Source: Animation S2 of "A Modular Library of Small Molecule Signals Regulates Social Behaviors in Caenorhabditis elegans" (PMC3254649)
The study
The authors compare metabolites of wild-type and daf-22 mutant worms, identify ascarosides carrying a tryptophan-derived indole group, and test how worms behave towards them.

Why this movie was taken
It is the treated plate of a pair; Animation S1 is the control plate without the compound. Wild-type N2 hermaphrodites (a strain that normally feeds singly) are on an agar plate with a lawn of E. coli OP50. The indole ascaroside icas#3 was mixed into the agar at 1 pM before pouring, so there is no imposed gradient. One panel, greyscale, no fluorescent marker: worms are dark, and the round textured area is taken to be the lawn. Worm number is not given in the caption; the frames look like the paper's high-density assay (about 120 worms per 5 cm plate). 18 frames, one every 10 min, during a 3 h experiment. No clock or scale bar.

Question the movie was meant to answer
How are the worms distributed on the plate, relative to each other and to the lawn, and does this change over time?

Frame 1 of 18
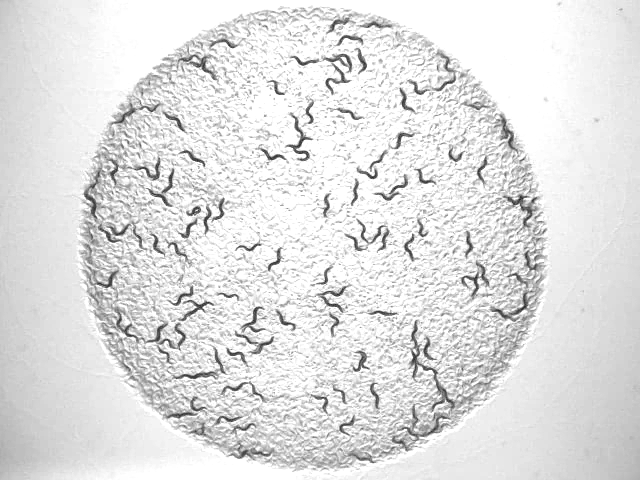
The worms are feeding on a lawn of E. coli, and most are still spread across it singly. N2 hermaphrodites carry a high-activity form of the neuropeptide receptor NPR-1, which in other work damps the RMG sensory circuit that drives clumping and gathering at the thick, oxygen-poor lawn border in many wild isolates. Worms also secrete ascarosides, which their head chemosensory neurons detect. Here icas#3 pervades the agar at 1 pM, so it offers no gradient to climb. Any gathering would have to come from changed responses to neighbours, bacteria, oxygen or locally secreted cues, and the experiment asks whether so little compound is enough.

At this first time point, all the visible worms are on the food, and many hold the sinusoidal posture of crawling, though one still cannot show their speed. Short curved furrows cover the lawn, probably crawling tracks, which would mean the worms had explored it before filming began. Several pairs and small groups touch, and some worms lie along the rim, but there is no large clump. At this density some contacts are expected by chance, and N2 also shows some bordering, so this arrangement alone does not reveal a response to icas#3.

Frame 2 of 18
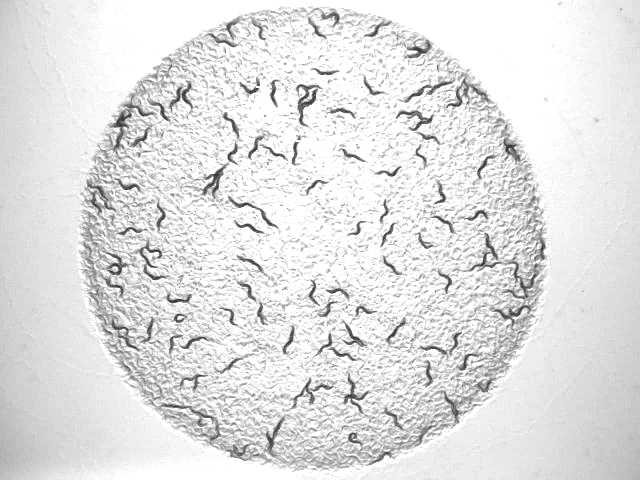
The worms have kept moving across the food without settling, so the population has reshuffled but not gathered. Almost none can be matched to its position 10 min ago, which shows displacement but not speed, because even a worm slowed by bacteria can travel many body lengths in that time. Individuals cannot be followed across so long a gap.

Contacts have turned over too. The groups near the top and centre of the lawn are no longer in place, while a few worms now tangle together in the upper middle and others lie side by side to the left of it. This fits brief encounters between foraging worms better than stable clumps, although a group could have moved as a unit. A few worms are tightly curled, perhaps caught in reorienting turns.

Small groups still line the rim, and no worm is visible off the lawn. The bacteria apparently continue to hold them, and no response to icas#3 can yet be separated from ordinary feeding and bordering.

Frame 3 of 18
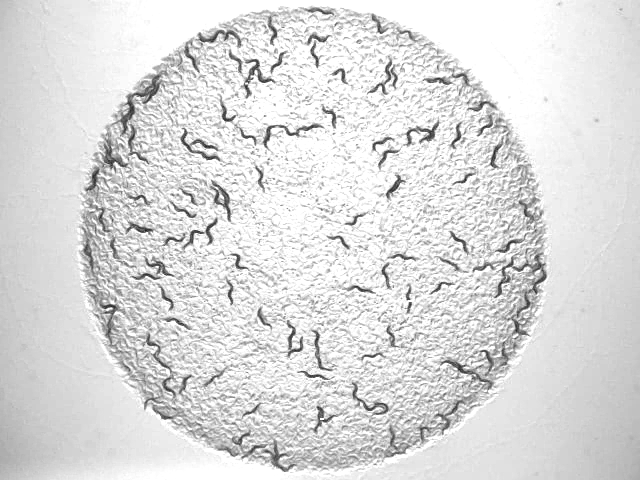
The worms may be starting to favour the lawn border: the middle of the food holds fewer of them than 10 min ago, while more lie along the rim, most clearly in the overlapping string at its upper left and along its right and lower edges. In other work, the thicker bacteria at a border use up more oxygen, and worms stay there when URX and related oxygen-sensing neurons drive them away from higher oxygen. NPR-1 normally weakens this in N2, so icas#3 could be shifting that balance. However, one interval cannot separate this from chance, or from worms simply turning back and lingering when they meet the edge.

Attraction between worms is less evident. The tangle in the upper middle is no longer where it was, and a similar one lies to its upper left, either the same group moved or a new encounter. Other contacts involve only two to four worms, and many animals still feed singly.

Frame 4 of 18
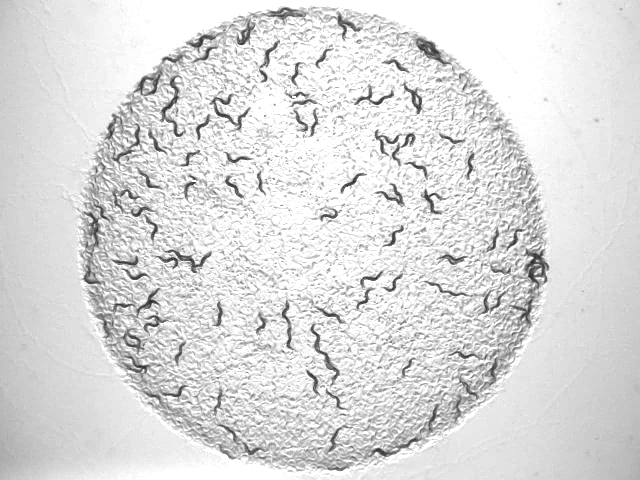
Worms at the border have begun to bunch into compact knots, the first groups in which bodies overlap too tightly to count. One sits on the upper right rim and another on the right rim, with a flatter bundle at the top. Meanwhile the string along the upper left has thinned and the lower right edge is more open, so the rim has not simply filled further, and my earlier hint of growing border preference is not strengthened.

A border knot could form if worms that meet there slow, turn or stay in contact. Respiring neighbours could lower local oxygen, sensed by URX and relayed through RMG, and their secretions could add cues. In other work, attraction to indole ascarosides needs the ASK sensory neurons and their AIA partners but not RMG (PMC3254651, PMC6719183), so icas#3 could prolong such encounters by a route separate from the oxygen circuit. Chance meetings remain possible until the knots persist.

Inside the lawn, most worms still feed singly or touch only a few others, in changed places, so any clumping is local so far.

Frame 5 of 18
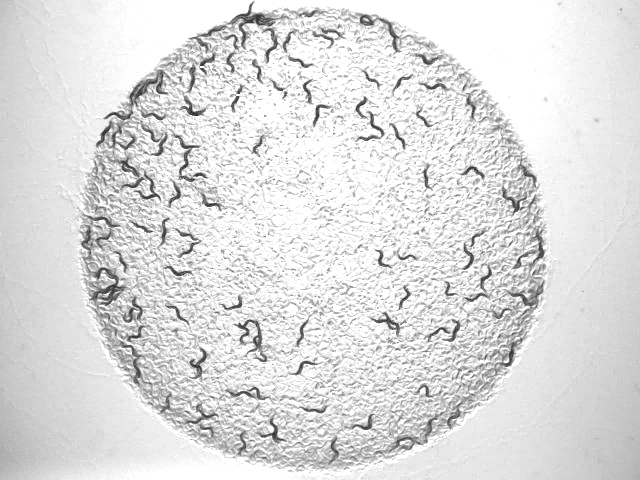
The worms have shifted outward, leaving the middle of the lawn almost empty while more feed in the outer band, especially along its upper left. The inner half of the lawn, by radius, now holds about 8% of the visible worm area against 15% 10 min ago, and about half lies in the border zone, so the preference I played down in the last note is back. A worm or two may drift back to the very centre between frames, but the inner lawn as a whole has been thinning since filming began. The mechanism could be altered oxygen or food sensing, simply slowing and turning more in thicker bacteria, or leaving a middle that has been grazed and furrowed.

The knots are not yet stable. The compact one on the upper right rim has broken up and the one on the right rim has loosened into separate worms, while bundles of several bodies now occupy the top, upper left and left rim. Worms therefore seem to join and leave within 10 min, and the left side's crowding would itself raise encounter rates. Ends of worms project past the edge at the top and upper left, probably probing before turning back. icas#3 may be prolonging contacts, perhaps through ASK and its partner interneuron AIA, but crowding alone could produce these bundles.

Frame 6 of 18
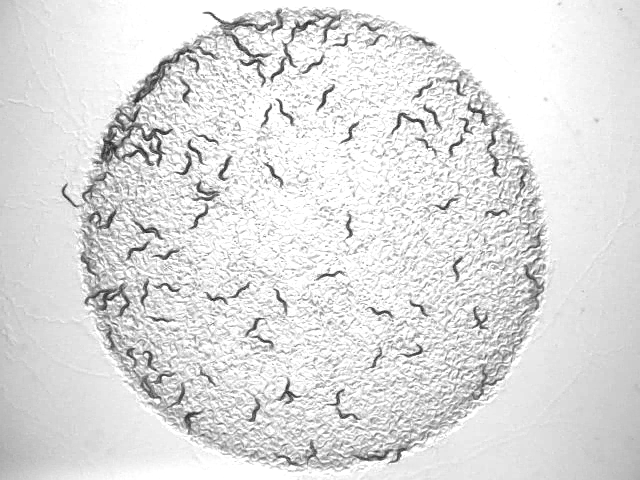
The worms are now accumulating at the upper left border, where crowding has lasted from one frame to the next for the first time. The short bundle there has become a long band of bodies pressed along the rim, with a dense knot just below it and several touching worms extending inward. A looser group also still occupies the lower left rim. Ten-minute gaps cannot show whether the same animals stayed or newcomers replaced those that left, but either way the site keeps its worms.

Such persistence fits reduced departure, perhaps because bacteria and crowded worms lower oxygen locally or because icas#3 alters responses to neighbours. Uneven bacterial thickness could equally favour this side.

Retention is incomplete: one worm lies almost wholly outside the left edge, and faint lines on the bare agar are probably tracks from excursions. A few worms have returned to the middle, so its emptying was partly fluctuation, and many animals still feed singly.

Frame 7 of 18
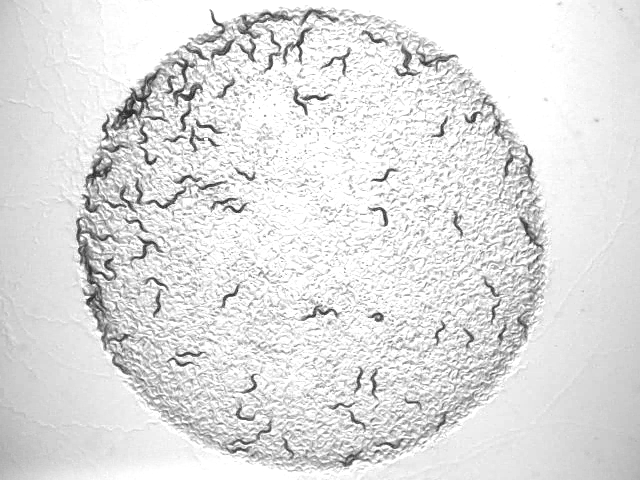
The left border keeps holding worms, but as a shifting crowd rather than one fixed clump. The long upper left band has shortened and its densest part now lies farther down the rim, while the knot that sat below has opened out. A new string of overlapping bodies lines the left rim lower down, and the lower left group has thinned. Worms are probably leaving and rejoining along this stretch, with encounters delaying departure, though bodily shifts of whole groups would look similar.

Inside this border many worms still lie singly or in small touching groups, so attraction to neighbours remains weak compared with preference for this side. The right rim holds only small bundles, and the middle is again sparse. Locally lower oxygen, secreted cues or thicker bacteria could each bias the left; icas#3, uniform in the agar, could strengthen responses to them but could not itself mark one side. The worm outside the left edge is no longer there, consistent with a brief excursion.

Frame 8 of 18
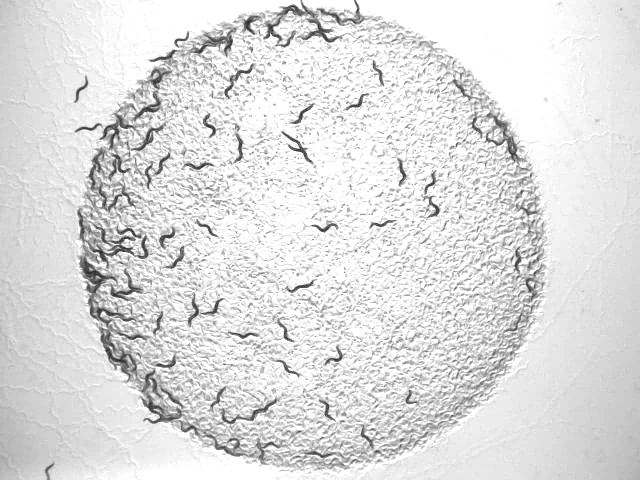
Crowding along the border has been redistributed rather than simply increased: the dense knot on the upper left rim has opened into loosely touching worms, bodies now overlap along the left and lower left rim, and another group of about a dozen lies tangled at the top. Almost two thirds of the visible worm area is now in the border zone and about four fifths in the left half of the lawn. Worms may travel along the edge and linger where they meet others, but groups could equally dissolve in one place and form in another, since no animal can be followed. Local oxygen use or secreted cues could hold a group wherever it forms, while the left side overall may still be richer in bacteria. icas#3 might prolong such stops.

The lower right rim has nearly emptied, yet several worms feed singly in the middle, so the gathering remains partial. Retention by food is also incomplete: two worms lie off the upper left edge, one just beyond the rim, and another is far out past the lower left. The bare agar on that side is now much more heavily tracked, so more worms have crossed there than the few caught outside. Time spent at the border probably gives more chances to leave, and these worms may return.

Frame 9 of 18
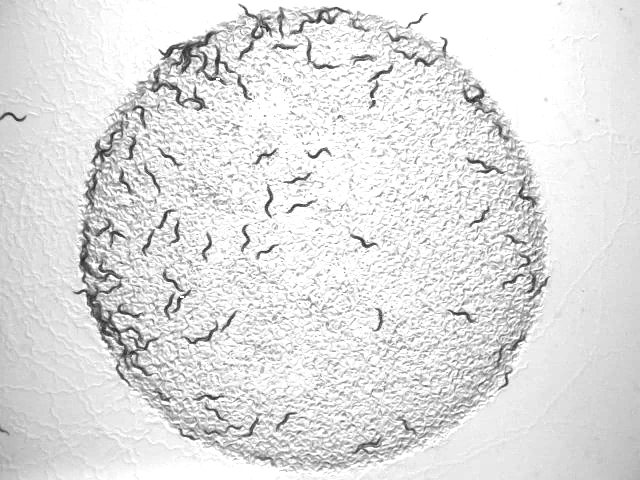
The worms have gathered again at the upper left border, where a dense tangle with bodies splaying inward now occupies a stretch that held a smaller bundle 10 min ago. Another crowd persists on the left and lower left rim while the lowest knot has thinned, so groups seem to form and dissolve at several places along this side. About two thirds of the visible worm area remains in the border zone, hardly more than before, so the zone stays full while its clumps change. The repeated return to the upper left revives locally thicker bacteria as a cause, though arriving worms could also be held by neighbours through lower oxygen or secreted cues.

Several more worms line the right border, so edge preference is not purely one-sided. Worms in the middle still mostly feed without touching, which suggests that icas#3, if it is acting, prolongs encounters mainly where the border already slows or concentrates worms. A worm is far out on the left and another lies just off the upper right, so food still does not hold every animal. In other work wild-type worms on small lawns usually return within a minute or two (PMC10752585), so after 10 min these are more likely new leavers than earlier ones.

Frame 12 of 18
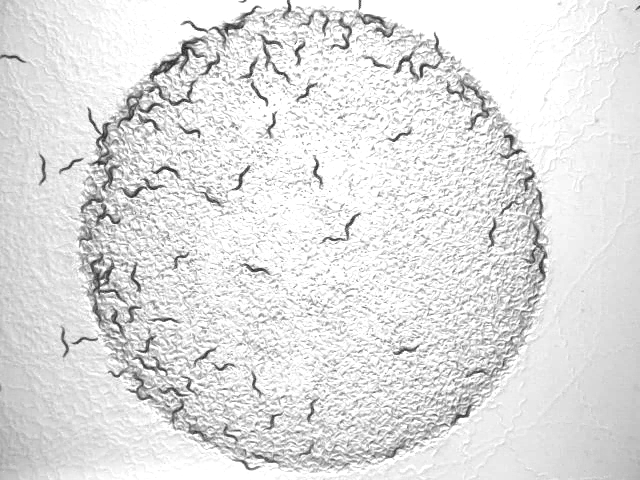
The worms are still bordering, and the border now exchanges animals with the bare agar more actively. About two thirds of the visible worm area on the food stayed in the border zone through all 30 min, the upper left edge was never vacated, and a thick bundle formed at the top and then loosened into separate worms. The zone thus stays crowded longer than any single clump does, favouring slowed departure or repeated return over lasting attachment between neighbours. Strings of worms now also line the upper right and right border, although the left half of the lawn still holds more than twice as much worm area as the right and the lower right stays sparse.

More worms are off the food: several crawl outside the left edge, and others straddle the rim there and at the top. Crowded worms and thick bacteria release carbon dioxide, which N2 avoids in other work through BAG and other sensory neurons (PMC3115024), so crowding might push some out. Roaming across the edge could explain it too. Worms inside still mostly feed singly, so any icas#3 effect remains partial and unproven without the control plate.

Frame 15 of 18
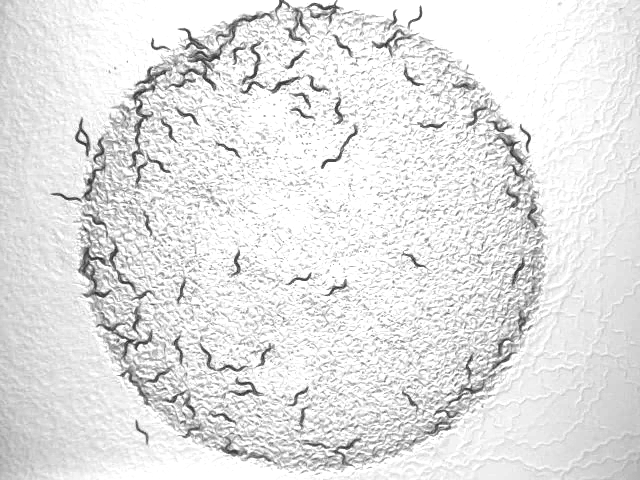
The border crowd loosened and then re-formed within this half hour, so bordering is a reversible state, though the worms never abandoned it. For the first 10 min the crowd grew, with long overlapping strings along the upper left, left and right rims. By 20 min those clumps had opened out, with many worms feeding across the middle and a dozen or so on bare agar or straddling the edge on several sides. The border zone's share of the worms on the food fell only from about 70% to 60%, so clumping collapsed more than bordering did. By 30 min overlapping bodies again lined the upper left, and fewer worms were off the food. New wavy tracks to the right record such excursions.

This loosening shows that worms leave clumps readily, while turning back at the edge, slowing in thick bacteria, or perhaps a preference for lower oxygen keeps many in the zone. Scattering both inward and outward could reflect carbon dioxide avoidance, a brief roaming bout or a disturbance of the plate.

The lower right rim, until now sparse, holds several worms. Away from the rim, a few small knots came and went within single intervals, so any icas#3-driven attraction still produces brief contacts, not lasting clumps.

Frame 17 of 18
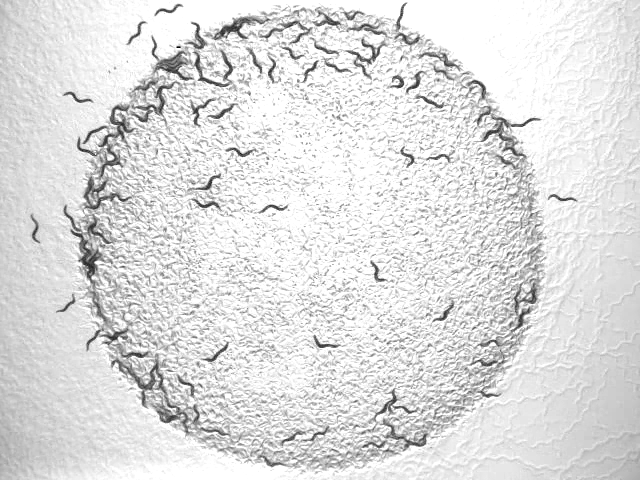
The worms have packed the border further through these 20 min, so the regathering was not just a passing swing. About three quarters of the visible worm area on the food now lies in the border zone. Bodies overlap along the left and lower left rim, more line the top and upper right, and the middle keeps only a few single feeders.

Clumps within this zone still turn over. A large tangle at the upper left 10 min ago has given way to smaller bundles, one with several bodies pressed side by side. Such alignment could reflect attraction to neighbours, possibly enhanced by icas#3, or simply crowding along a narrow strip of thick, probably oxygen-poor bacteria.

More worms are now on bare agar, mostly beyond the left and upper left edge, although the rim stays crowded and the middle has not refilled. Excursions therefore need no general dispersal. Ongoing exchange, with worms turning back or slowing at the edge, fits better than lasting attachment; low-oxygen attraction is less certain in N2, whose NPR-1 variant suppresses it on food in other work (PMC3937155).

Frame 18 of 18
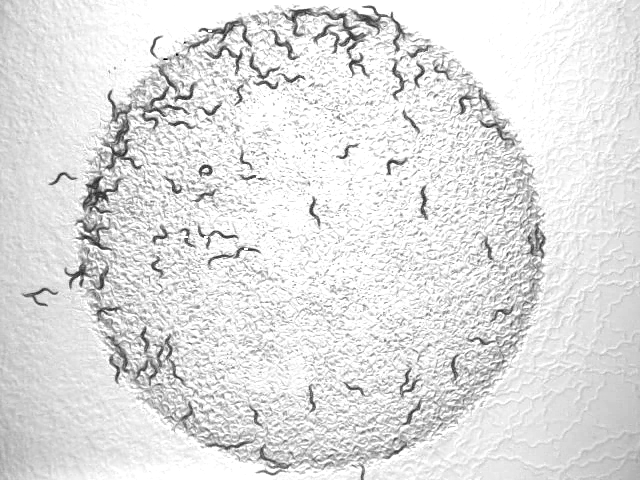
The worms still crowd the border after nearly three hours, but many have also moved inward. The border zone's share of those on the food has slipped from about three quarters to just under two thirds, and about a dozen now feed in the left half of the interior, singly or in brief contact. Fewer are on bare agar, so the rim is exchanging animals with both sides.

The aligned bundle at the upper left has dispersed, while worms overlap at the top and in a knot on the left rim. Farther down that rim, several bodies radiate from one point. Narrow food alone explains this star less easily than side-by-side packing, so mutual attraction is plausible, though a chance pile-up is not excluded.

Clump turnover does not rule out attraction: in other work, npr-1 mutants also move in and out of their aggregates, but those clusters persist while individuals change (PMC6522220), whereas here the clumps themselves come apart within 10 min. icas#3 may therefore raise attraction through ASK and AIA without fixing worms in place. The movie shows a crowded, fluctuating border and partial clumping; attributing these to icas#3 requires comparison with control plates.

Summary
The worms began scattered over the food, mostly feeding singly and no denser at the border than its area predicts: about 34% of the visible worm area lay in an outer zone making up about 32% of the lawn (0 min). By 30 min compact knots had appeared at the rim, and from about 50 min overlapping worms crowded the upper left and left border while the centre thinned. The border share reached about two thirds by 80 min and stayed near that while clumps formed and dissolved. By 110 min strings of worms also lined the upper right and right border, with several animals on bare agar. The clumps opened out near 130 min, although about 60% of the worm area stayed in the border zone, and the crowd then rebuilt to a peak of about 74% at 160 min. It still favoured the top and left at 170 min, when some fed inside.

The border is therefore a preferred zone with constant exchange. In other work even wild-type worms favour the dense edge of small lawns and often reverse when their heads poke past it (PMC10752585). Here thick bacteria, respiring neighbours and secreted cues may add to that, and grazing of the middle could push worms outward. NPR-1 normally suppresses N2's search for low oxygen on food (PMC3937155). Uniform icas#3 could shift responses to local cues through ASK and AIA, which attraction to indole ascarosides needs in other work, without RMG (PMC3254651), but no neuron's activity was observed.

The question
The movie answers the descriptive question clearly. The worms shift from scattered feeding (frame 1) to uneven border crowding (frames 7, 12 and 18), with overlapping bodies at the rim. The change fluctuates, as the loosening in frame 14 showed. Contacts form small, changing clumps (frames 4, 7 and 18), and many worms remain single, so aggregation is partial. Bordering is better supported than mutual attraction, because crowding in a narrow zone itself creates contacts.

The paired control plate makes a treatment effect more plausible. In the eight frames of it that could be read, worms already bordered in the first (about 49%) but never gathered further, staying between about 43% and 53%. Large overlapping groups held about 9–24% of the worm area there, against 25–42% here in most frames after 40 min. The control therefore shows that some bordering is ordinary N2 behaviour, while the later build-up occurs only on the icas#3 plate. This is one plate each, the control's frame times are uncertain and the two began differently, so causation still needs replicates and tracking of individual worms.

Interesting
1. Border crowding is lopsided: the left half of the lawn holds about 60–79% of the worm area from frame 5 onward. The control leans the same way more weakly, about 54–60%, so a shared plate or room asymmetry may be amplified by recruitment. Thicker bacteria could also bias it. I am confident of the bias, not the cause. Rotate plates, map bacterial density and measure oxygen.

2. Excursions onto bare agar become commoner: none are evident in frames 1–5, several in frame 12, and about a dozen worms are off or straddling the edge in frames 14 and 17. Tracks spread first beyond the left edge, then beyond the right near frame 14. The control shows at most one or two such worms and no spread of tracks. Crowding may raise carbon dioxide, or food quality may fall. I am confident of the increase, although tracks accumulate and overstate current activity. Compare densities, fresh lawns and BAG-defective worms, using faster imaging.

3. Small dark specks in the central lawn roughly double between frame 1 and frames 5–7, then stop increasing for two hours. Eggs laid continuously should keep accumulating, so most specks probably come from grazing and furrowing of the lawn rather than egg laying, though worms moving away from the centre would also slow the gain. Confidence is low, because an egg would be only a pixel or two wide. Magnify the specks, and count eggs by region with and without icas#3.

